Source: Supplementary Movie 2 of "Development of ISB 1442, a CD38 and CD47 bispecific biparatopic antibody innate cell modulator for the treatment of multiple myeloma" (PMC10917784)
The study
The authors build and test an antibody meant for multiple myeloma. CD38 is a surface protein on myeloma cells; CD47 is a widely expressed surface protein that binds SIRPα on myeloid cells and inhibits phagocytosis. The antibody's Fc part is also modified.

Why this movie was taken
It is a live co-culture of human monocyte-derived macrophages (blue, CellTrace Violet) with KMS-12-BM human myeloma cells, which have low CD38 (green; the methods list CFSE or Far-Red for tumour cells, so green is probably CFSE). ISB 1442 is present at 80 nM. A companion movie uses a control antibody. Single panel, Perkin Elmer Operetta, confocal mode, 20x water lens. The methods give one image every 5 min for about 2 h (26 time points); this file has 25 frames and no printed clock, so exact times are unsure. Scale bar 20 µm.

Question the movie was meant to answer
How do the macrophages and the tumour cells behave towards each other over time when this antibody is present?

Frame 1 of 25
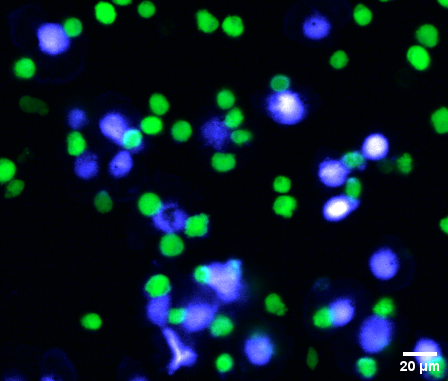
Two human cell types meet here: monocyte-derived macrophages, filled with CellTrace Violet, and KMS-12-BM myeloma cells, probably filled with CFSE. A macrophage weighs "eat" against "don't eat" signals on each cell it touches. Antibody Fc engages its Fcγ receptors and drives actin to wrap the target, while tumour CD47 binds SIRPα and restrains that response. ISB 1442 is built to shift both sides: its CD38 arms anchor it to the myeloma cell, after which its deliberately weak CD47 arm can bind efficiently (PMC11231100), and the modified Fc engages the macrophage. Low CD38 makes this line a demanding test of whether enough antibody binds to trigger phagocytosis.

The culture is already past first contact, and wrapping seems to have begun. Many myeloma cells are still free, round and evenly labelled, but others are pressed against macrophages. One macrophage in the close-up touches three; a very thin CellTrace sheath already outlines two of them, and another outlines the cell perched on the bright macrophage at upper centre. Free cells lack such an outline, so these are probably thin cups reaching around targets that still sit outside the cell body. The dye-poor centre of the close-up macrophage could be a vacuole or the nucleus. Faint skirts around several macrophages are probably thin, spread lamellae. Whether thin wraps become uptake needs time to show.

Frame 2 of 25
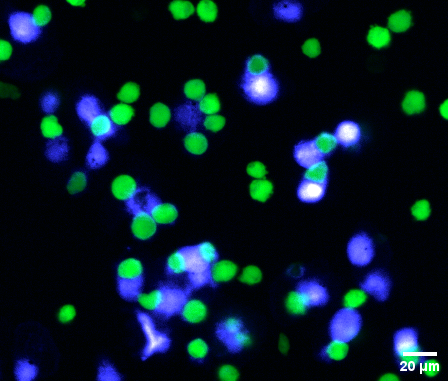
Macrophages are thickening and closing wraps that had barely begun, which shows that contact here can lead to engulfment. The large bright macrophage at upper centre now surrounds its perched myeloma cell with a thicker collar of dyed cytoplasm, like a phagocytic cup closing before the target is pulled in. In the right-hand chain, the lowest bright macrophage, which had reached out a short tip, now flanks its target, and that target is squeezed into a wedge between two macrophages. The pulling and squeezing probably come from actin-driven membrane extension downstream of Fcγ receptors, with CD47 restraint reduced, though the frames cannot separate these inputs.

The macrophage with the dye-poor centre draws two of its targets together, and each now has a thin, nearly complete dyed outline although both still bulge from the cell body. Wrapping therefore seems to run ahead of inward movement. The free pair between the clusters keeps its shape and gains no outline, so the change tracks with macrophage contact. The whole field shifted by about 18 µm, so that common displacement is not migration, and a focus change could add some of the dye overlap.

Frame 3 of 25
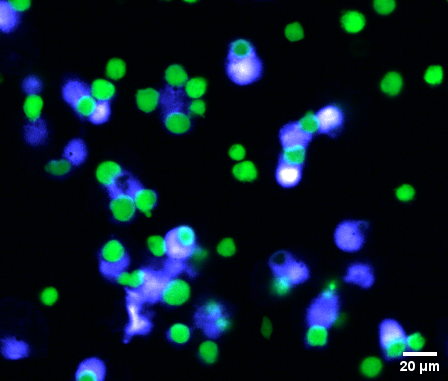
Macrophages are now completing some wraps, though adjacent contacts on one cell do not advance together. The close-up macrophage that held a myeloma cell at each upper corner rounds up: one target now lies within its outline behind a complete dye-rich rim, probably a closed or nearly closed phagosome, while the other remains outside with less dye overlap. Overlap alone therefore did not mean commitment; local antibody density, Fcγ receptor engagement or geometry may decide each contact. At lower left, another macrophage thickens the thin cytoplasm outlining the target at its top, and the upper-centre cup still rims its target all round while that target bulges from the cell.

Macrophages also move relative to their neighbours: at left, one leaves its cluster and settles against a dim, elongated tumour cell. A faint CellTrace sheath already outlined that cell, so the macrophage body may be following its own thin process onto a target it had wrapped. Near the lower right, a tumour cell at a macrophage's pole shows only as a small bright spot and a blurred patch, probably because most of it lies outside the focal plane. The free pair stays intact.

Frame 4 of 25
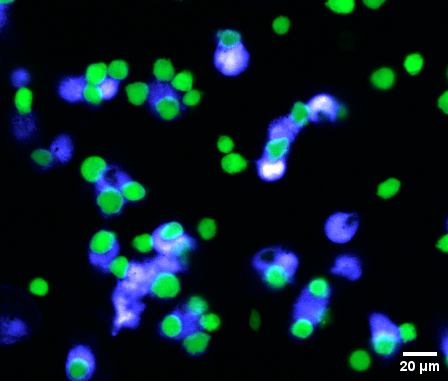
Macrophages are still recruiting targets, even while holding others. The bright macrophage at the end of the right-hand chain puts out a thin process that reaches the larger cell of the free pair, which tapers to a point facing it, suggesting a tether or first touch. At lower centre, a macrophage moves in among several myeloma cells, and its cytoplasm starts to rim the left one; sharper focus explains some of this change. In the close-up, the macrophage with the hollow thickens its wraps around two targets while the third stays on its surface, and the macrophage in the upper-left cluster draws one of its several targets inward as the others stay outside. Local Fcγ receptor signalling probably drives such separate cups.

The hollows in some macrophages could be vacuoles or dye-excluding nuclei. The partly hidden tumour cell near the lower right is in view again, round and full-sized at the macrophage's pole, so it is held there rather than eaten.

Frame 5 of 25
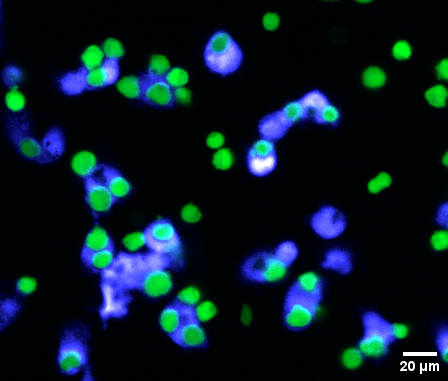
Macrophages are now closing wraps and ending shared claims on targets. In the right-hand chain, the lowest macrophage takes the myeloma cell it had shared with the middle one: its cytoplasm now rims that cell all round, while the middle macrophage is left outside the rim. The upper macrophage of the chain gains a rimmed target at its free end. At lower left, a macrophage already holding one target brings a second, previously wedged against the neighbouring cluster, within its outline. The upper-centre macrophage draws its perched target down into one rounded body, so the wrapped cell now moves inside. Actin-driven closure followed by inward pulling would probably explain this; the side with stronger local Fcγ receptor signalling may win a shared target.

Not every contact holds. At far left, a dim macrophage stretches down onto the dim target that its brighter neighbour already wraps, so that cell too may be contested. The process toward the free pair has withdrawn and the larger cell is round again, so that first touch was not held. Several targets at lower centre remain outside.

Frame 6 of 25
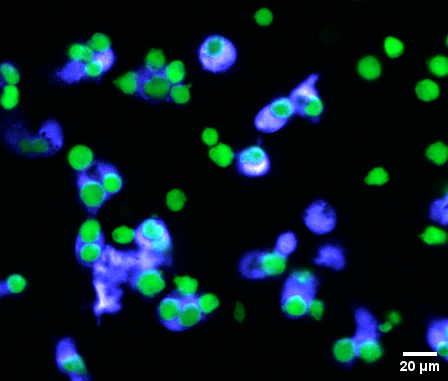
Macrophages are now settling shared claims and separating, each with its own cargo. In the right-hand chain, the middle macrophage draws the myeloma cell it shared with the upper one into its outline behind a complete rim. The lowest macrophage detaches, leaving a faint wisp between them that is probably a retraction strand. Its rimmed target has become lopsided with a smaller CFSE-rich core, which may mean that the phagosome is deforming or its contents are changing, though a shift in optical plane could also do this. The upper-centre target now lies deeper inside its rounded macrophage.

Carrying cargo does not stop new contacts: the lowest macrophage again reaches the larger cell of the free pair, which tapers toward it, so the withdrawn touch was not final. At lower right, the small target at the macrophage's side shows only as two small profiles; blebbing or movement through the focal plane could both give this, so it need not be breakup. The macrophage there holds two larger targets more closely at its base.

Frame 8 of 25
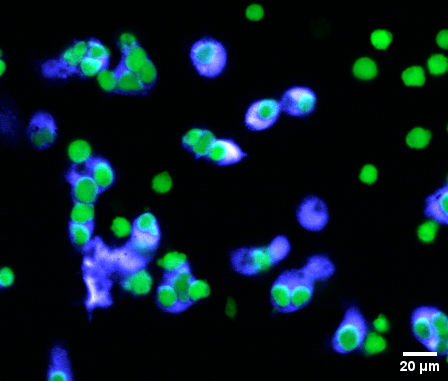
Macrophages that already hold one tumour cell are capturing more, so a first meal does not exhaust their capacity. The bright macrophage that had just touched the free pair now extends thin cytoplasm around both cells beyond its first cargo, first the nearer and then the farther. It stretches into a tapered body, suggesting that membrane is redirected toward the new targets. At lower centre right, a macrophage takes a myeloma cell from its flank to inside its outline between successive frames, about 5 min if the stated interval holds. Two targets now sit side by side, each rimmed by dye, as expected for separate phagosomes. At far left, the contested dim target ends up within the brighter macrophage's body.

Other steps differ: the upper macrophage of the right-hand chain withdraws its pointed extension and rounds around its target, while two cells at the lower-centre cluster remain outside, irregular and blebbed. The distant free cells stay uncaptured, so contact probably limits their uptake.

At lower right, one target now sits behind a complete rim, while a round cell takes the place of the two small profiles and remains outside.

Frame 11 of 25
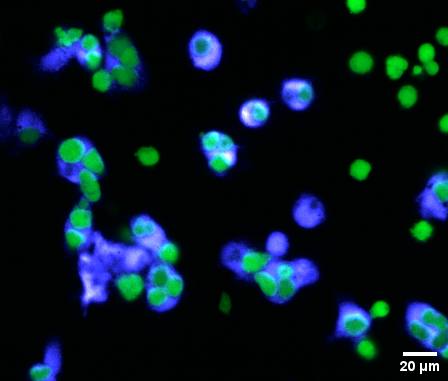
Macrophages are now turning extended wraps into compact, multi-target loads, but a wrapped target can still slip out. The macrophage that had stretched over the former free pair pulls in and rounds up, and three CFSE-bearing bodies now lie within its outline, one small and dim, which could be early breakdown or a slice through its edge. Actomyosin contraction would explain the compaction.

At lower centre, a macrophage takes the target on its right flank inside within about one frame and soon holds three. It loses the blebbed target at its top to a neighbour, which reaches down and cups it, though that cell still protrudes. In the left-hand chain, the upper macrophage brings its uppermost target inside a dye-rich rim, while the target it had wrapped at its base is stretched out into the gap toward the macrophage below. A dyed rim therefore did not always mean a sealed phagosome, and the two macrophages may be pulling on that cell.

Contact alone still does not ensure uptake: the ragged macrophage at lower left keeps an uncaptured target at its side, and the lower-right macrophage sends processes to two cells without wrapping them. At upper left a held tumour cell becomes lobed and fragmented, from death or nibbling; a free cell at upper right also becomes lobed, so macrophage contact may not be required.

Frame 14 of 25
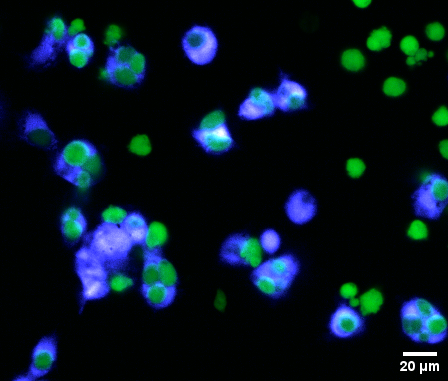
Capture now runs alongside release, and a contested target can still get away. The macrophage above the three-target cell and that cell squeeze a myeloma cell into an elongated bridge between them, but it then rounds up outside both, so its cups probably never sealed. In the left-hand chain, the stretched cell leaves clear view: a thin strand of dyed cytoplasm still joins the two macrophages around a blurred CFSE streak, with small CFSE-bearing bodies at either end. It is probably still held between them out of focus, or has lost pieces to each. Elsewhere uptake finishes: the bottom-left macrophage draws its target from one end to mid-body.

At upper left, a dim macrophage's tip laps over a cell without a clear rim, so capture is doubtful. That cell had looked whole and round just before, which weakens my fragmentation reading.

Loaded macrophages keep remodelling. The former free pair's captor pushes its cargo to opposite poles, the top one bulging, so that wrap may not be closed. The lower-right macrophage retracts its processes and rounds around its meal, leaving two neighbours untaken.

Cargo in the macrophage above the three-target cell becomes smaller and weaker in CFSE, possibly through early digestion or a changed optical slice. Among the free cells at upper right, one breaks into blebs far from any visible macrophage, probably by apoptosis.

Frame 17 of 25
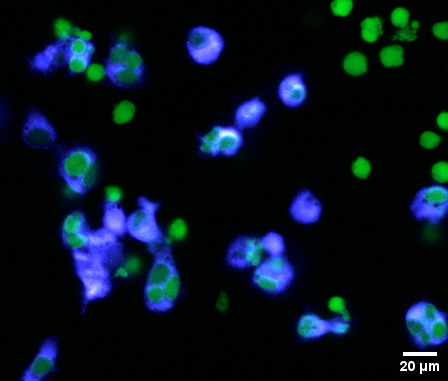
Macrophages keep reaching for targets they have not wrapped and reshaping those they hold. At lower right, the macrophage stretches into a dumbbell, pushing a new lobe toward its two neighbours. CFSE in that lobe could be overlap with the larger neighbour, which blurs and leaves clear view at the same time, so it is not good evidence of eating. The smaller neighbour stays round and trails a thin CFSE-bearing strand toward the lobe, either pulled by the macrophage or a bleb of its own.

The three-target macrophage extends a narrow tip toward the escaped contested cell, which stays outside. An ovoid macrophage pulls out of the ragged cluster with an uncaptured tumour cell balanced on its tip, so the ragged body held more than one macrophage. The former free pair's captor draws its bulging cargo inward and compacts, then that cargo's side turns ragged and speckled, perhaps from early breakdown or renewed membrane ruffling. At lower centre right, the target wedged beside a dim macrophage becomes weak and patchy amid macrophage dye, suggesting uptake, breakup or loss of focus.

Uptake can fail: the upper-left cell that a macrophage tip had lapped over sits outside again, so that cup probably never sealed. The dying free cell at upper right crumbles into granules without macrophage contact, strengthening the apoptosis reading.

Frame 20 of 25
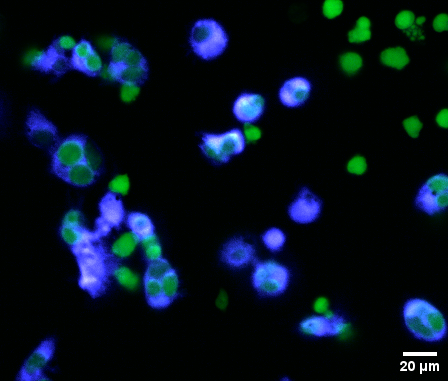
Macrophages are still adding whole targets late in the movie while working through earlier ones. The upper macrophage of the left-hand chain, already holding one large and one dim target, gains a second round CFSE-bearing body behind a dye-rich rim within about one frame. It is probably the cell that had slipped from its base and then lay blurred beneath it, so a lost target can be recaptured.

The former free pair's captor covers its ragged cargo with its own cytoplasm, and that cargo looks smooth again while spiky projections persist at the macrophage's edge. That favours ruffling and renewed wrapping over the breakdown I suggested. At lower centre right, the patchy CFSE in the dim macrophage fades stepwise until little remains, as digestion or dispersal of its target would do, though no clear rim ever enclosed it and a shift in plane could explain the loss.

Contact remains reversible: a tumour cell, perhaps the escaped contested one, is again squeezed between the same two macrophages. The lower-right dumbbell shortens, its larger neighbour shows as a blurred patch beside the outer lobe, and its smaller one remains outside with the strand reduced to a bead, so neither is captured. Debris at upper right stays uncleared, with no macrophage nearby.

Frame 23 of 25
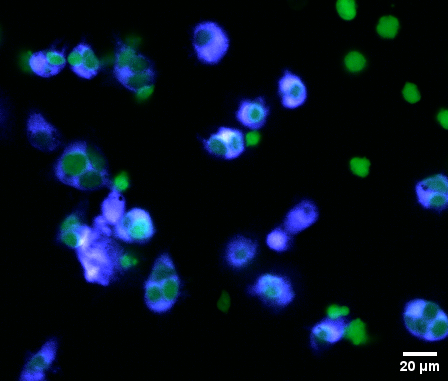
Macrophages are now settling the long contest at lower centre left. The macrophage above the three-target cell stretches down over the squeezed myeloma cell, then detaches and rounds up, while the three-target cell is left with an empty, tapered tip. The winner soon appears larger, with a strongly CFSE-labelled body and a dimmer one inside its outline. It probably swallowed the contested cell, though the cargo was not obvious one frame earlier, so it may have lain out of plane.

At upper left, a macrophage rounds up and draws its perched target into its outline, where it sits in a dye-poor pocket as expected for a phagosome.

Other contacts stay unresolved. Beside the ragged macrophage, whose thin cytoplasm spreads faintly beneath them, one target disappears from view and another shows only as small profiles. Targets there have already come and gone between frames, so movement through the focal plane is likelier than uptake. At lower right, the dumbbell contracts between two neighbours and takes neither: the larger is full-sized and plainly outside. The target touching the former free pair's captor also remains outside.

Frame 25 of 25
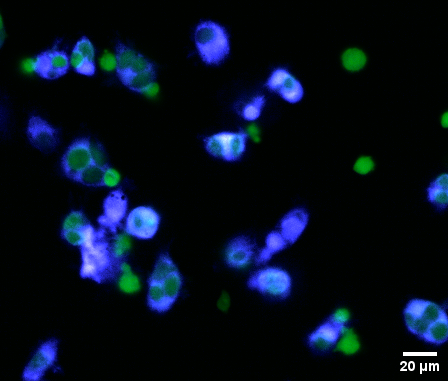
Macrophages end the movie heavily loaded but still pursuing targets. The left macrophage that already holds three draws another myeloma cell tightly into its lower corner, where thin dyed cytoplasm now curves partly around it, probably a new cup. The lower-right macrophage stretches toward its smaller neighbour and overlaps its near edge, while the larger one stays outside. At lower centre right, two macrophages without visible cargo have joined end to end, and the smaller puts out a process between two neighbouring macrophages, probably by actin-driven protrusion; they are touching other macrophages, not tumour cells.

The winner of the contested cell briefly shows a strongly labelled, rimmed body, supporting uptake, before the signal weakens within one frame. That is too fast for ordinary digestion, so the cargo probably left focus. Beside the ragged macrophage, large lobed CFSE-bearing bodies return, so those targets had not been eaten. Some free cells drift out of view without macrophage contact, so their loss is no sign of killing.

Uptake under ISB 1442 is repeated but incomplete. In the companion control-antibody movie, macrophages hold many tumour cells at their edges but closed rims are almost absent, so frequent closure, rather than contact itself, is what probably depends on this antibody.

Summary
Macrophages weigh Fcγ receptor engagement against the CD47–SIRPα brake at each contact. ISB 1442 is designed to push both toward eating: it anchors to CD38, blocks CD47 and presents a modified Fc. Times assume 5 min per frame. At the start, many myeloma cells are free, but thin CellTrace sheaths already outline several that look merely touched. By about 15–20 min (frames 4–5) these wraps thicken and targets are drawn inward, probably by actin. By about 35 min (frame 8) some macrophages hold two or more, each behind its own dye-rich rim, and one has stretched over the former free pair. From about 50 to 80 min (frames 11–17) macrophages compact their loads while some contested targets escape, including one that had seemed wrapped. Late on (frames 20–25, about 95–120 min) loaded macrophages still add cells, and many engulfed bodies are dimmer in CFSE than free cells. Uptake stays uneven: some contacts never progress, some macrophages remain without visible cargo, and one free cell crumbles away from any macrophage.

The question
With ISB 1442 present, macrophages contact, wrap and engulf KMS-12-BM cells repeatedly, often several per macrophage, and compete for shared targets. Frames 1, 4 and 8 show contact becoming enclosure; frames 8, 17 and 25 show multiple rimmed cargoes persisting. The tumour cells show little directed behaviour: they are deformed when held, and uncontacted ones mostly stay round. In the control-antibody movie, macrophages also gather many tumour cells at their edges, yet one automated test for CFSE bodies behind a nearly complete CellTrace rim finds one case in all 25 frames there, against up to 14 in a single frame here. So the difference lies in closing the wrap, not in finding targets. This is one field each, and the control is more crowded and less sharply sectioned, so the contrast supports an antibody effect without sizing it. Fc engagement still cannot be separated from CD47 blockade. The field also shifts by about 60 µm, mostly before frame 8, and cells leave focus, so loss of free cells cannot be read as uptake or killing.

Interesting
First, engulfed targets lose more CFSE signal than free cells. Between frames 11 and 25 a large cargo in the left macrophage falls by about half, while a free cell falls by about a fifth, probably by bleaching; a cargo in the three-target macrophage falls by about a third. Fluorescein excitation is strongly pH dependent (PMC2699028), so the extra loss may report phagosome acidification. I am moderately sure, since focus, digestion and dye leakage also matter. Bafilomycin, or a pH-insensitive dye alongside CFSE, would test it.

Second, macrophages differ strongly: some hold three or more targets, while those in the ragged cluster at lower left keep uncaptured targets beside them and a few show no clear cargo throughout. Receptor levels, activation state or chance contact could explain this. The difference is clear, its cause is not. Tracking contacts per macrophage, then staining Fcγ receptors and SIRPα, would separate these.

Third, neighbouring macrophages pull on one target. The cell between the three-target macrophage and its neighbour escapes at least once before probably being swallowed, and in the left chain a wrapped cell is drawn out toward a second macrophage and later probably retaken by the first. Competition may delay or undo cup closure. I have low to moderate confidence; fast z-stacks with an actin reporter at different macrophage densities would test it.

